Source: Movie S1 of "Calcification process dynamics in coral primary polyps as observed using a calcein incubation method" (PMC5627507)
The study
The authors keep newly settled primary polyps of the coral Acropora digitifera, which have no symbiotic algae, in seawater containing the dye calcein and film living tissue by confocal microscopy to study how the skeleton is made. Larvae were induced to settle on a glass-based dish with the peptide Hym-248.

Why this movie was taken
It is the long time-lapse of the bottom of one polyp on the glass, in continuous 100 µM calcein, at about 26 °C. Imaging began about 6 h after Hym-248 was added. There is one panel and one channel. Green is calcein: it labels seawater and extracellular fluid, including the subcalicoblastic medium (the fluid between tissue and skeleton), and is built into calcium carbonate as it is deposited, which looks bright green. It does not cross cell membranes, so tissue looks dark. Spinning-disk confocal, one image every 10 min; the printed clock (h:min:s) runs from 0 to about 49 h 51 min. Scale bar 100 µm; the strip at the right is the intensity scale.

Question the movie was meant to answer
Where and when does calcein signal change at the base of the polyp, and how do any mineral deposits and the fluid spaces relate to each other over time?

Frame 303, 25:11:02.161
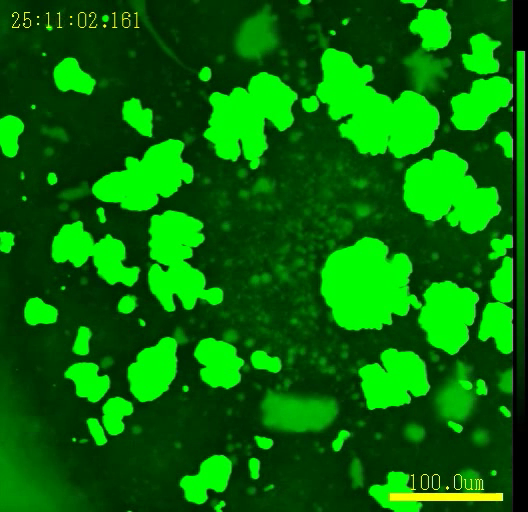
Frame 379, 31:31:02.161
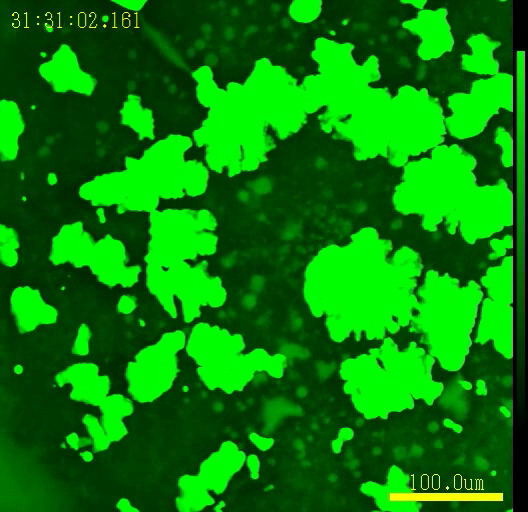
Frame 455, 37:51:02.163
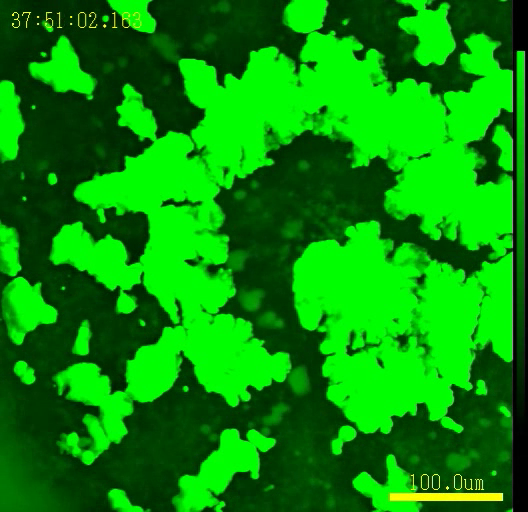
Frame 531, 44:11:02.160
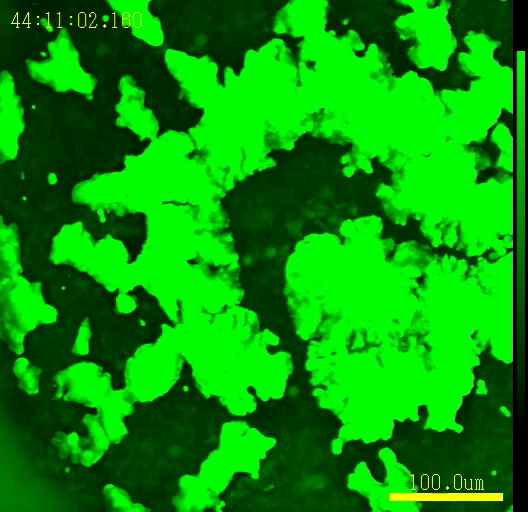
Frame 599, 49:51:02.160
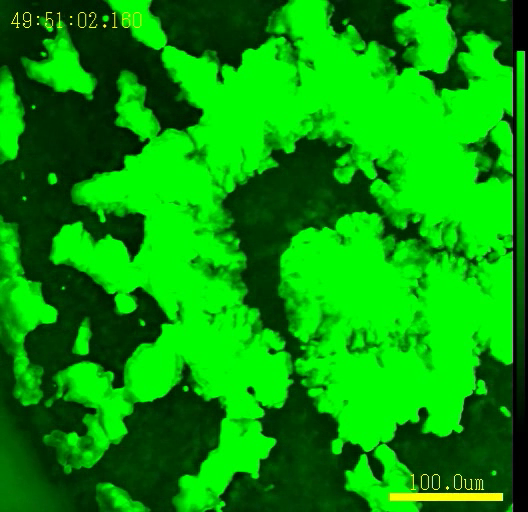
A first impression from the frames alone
Deposits called stalled change shape, and one seems to lose its shoulders, which could mean local mineral loss. Seen: the rod is a parallel-sided or slightly flared rectangle at about 21-25 h. By about 31 h one end has narrowed, and by 34-50 h it is a wedge with a pointed tip. The shoulders at that end retreat while the tip stays or extends. The rounded neighbour becomes angular and pointed over the same hours without a clear gain in size. Known: pure accretion at a fixed focal plane should not make an outline retreat. Inference: calicoblastic cells may dissolve or reshape some crystals, or fluid in this zone may fall below aragonite saturation. Alternatives are tilting or slight lifting of the crystal, a small focus change, or edge signal falling below display saturation. Neighbouring specks keep their size, so a uniform focus drift or uniform bleaching is less likely. The notes treated these deposits only as stalled.

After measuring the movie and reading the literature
Coral crystal changes shape; mineral loss not shown
A tiny rod-shaped mineral deposit under a baby coral turns into a wedge mainly because one end gains new signal, while its old edges dim by about a micrometre or less, as do the edges of the seven other small non-growing deposits measured, so the film does not show that mineral dissolved, although part of the rod's dimming remains unexplained.

Under this settled coral polyp most mineral deposits grow and fuse, while a few small ones near the margin stop. The first reader saw a stopped rod become a wedge and suggested local mineral loss.

First, what counts against my reading. I predicted the rod's dimming from two static specks, allowing shift, blur and gain. The fit explains only part: the right shoulder should fall from 210 to 198 and actually falls to 172, and by the end the fit is no better than none. That shoulder also dims before the new tip appears. So a uniform optical change is not enough, and I have lowered my confidence.

The shape change is real. From about 31 h new signal appears above the rod's upper end, 0 pixels at frame 366 and 38 at frame 444. The loss is much smaller than it looks. At a low threshold the listed edges move by under a pixel (0.8 px at most, about 0.7 µm) from frame 291 to 596. Of 396 rod pixels none falls below 90, against tissue near 50. Artificial erosion of one to three pixels would have put 18 to 73 pixels there. Thinner or partial-depth loss would escape this test.

The dimming is also not special to the rod. Of 13 small deposits, eight were not growing between frames 306 and 360. The right edge dims in 8 of 8, and the left edge dims by the end in 7 of 8; the exception is the rounded deposit, which grew there. The specks, said to keep their size, lose a quarter to a half of their bright area. The pattern is not perfect: the top edge dims in 6 of 8, not in the rod. Focus, blur and bleaching are plausible causes but untested in one saturated channel without depth.

The rounded neighbour was flat to about frame 360 and then gained 61% in area, partly by joining a neighbour. Three of the eight non-growing deposits (rod, rounded deposit, and one at x 101, y 215) later gained over 5% in area; the rod's gain, 392 to 432, had gone by frame 596 (396) as other edges dimmed.

The source paper reports that some crystals stop growing; its Fig. 2B marks others, not this rod, and no loss is described. In Stylophora the calcifying fluid stays supersaturated even in acidified water; skeletal loss in live microCT follows tissue withdrawal.

I conclude: shape change seen, mineral loss not shown, dissolution about 12% likely.

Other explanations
Local dissolution or cell-driven reshaping at the rod, about 0.12. For: shoulder dims 210 to ~170 before the tip grows, more than specks predict. Against: outline at threshold 110 moves under 1 px, 0 of 396 pixels go below 90, whole-pixel erosion of 1-3 px would be seen, and all 8 non-growing deposits dim on the right. Sub-micrometre or partial-depth loss is not excluded.
Tilt or lift of the rod itself, about 0.06. For: one-sided dimming with local excess. Against: edges stay within about 1 px; does not explain the other 7.
Threshold flicker with no growth, about 0.02. Against: 38 new tip pixels rising steadily to frame 444.
Calcein leaving intact outer mineral, about 0.02. Not separable from bleaching in one channel.

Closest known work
Nearest: PMC5627507 (source, opened). Same movie; reports uneven growth and arrest. Left as new: paused deposits can gain signal again on one side (3 of 8), a small extension.
PMC13215181 (opened by keyword): live microCT; skeleton lost where tissue withdraws, over weeks. Same idea of local loss; differs in scale, age and cause.
PMC4490415 (opened by keyword): Stylophora; calcifying fluid supersaturated and no SEM signs of dissolution even at seawater pH 7.2. Counts against undersaturation, but other species and stage.
PMC5241827 (opened by keyword): same species and stage, alkaline fluid pockets replaced by crystals; no crystal dissolution in the passages retrieved.
PMC3103511 (opened by keyword): calcein-stained crystals on glass, growing beside fluid spaces and also lying under close tissue.
PMC7316744 (opened by keyword): light-sheet imaging of Acropora muricata; not about crystals.

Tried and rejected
Whole-pixel dissolution: rejected by loss map, multi-threshold edges and injected erosion. Pure lateral drift: rejected; specks move about 0.4 px or less after frame 291 and the fitted shift is ~0.1 px. A single shift-blur-gain change for the whole field: tried and NOT sufficient (only 2 specks in the fit). Uniform dimming alone: cannot make the tip. Focus step as sole cause of the tip: speck outlines widen slightly near 379, but the tip rises to frame 444. Sensitivity: the loss map caught an object losing 0.49 of its pixels by 445, which I take to be a fluid pocket.

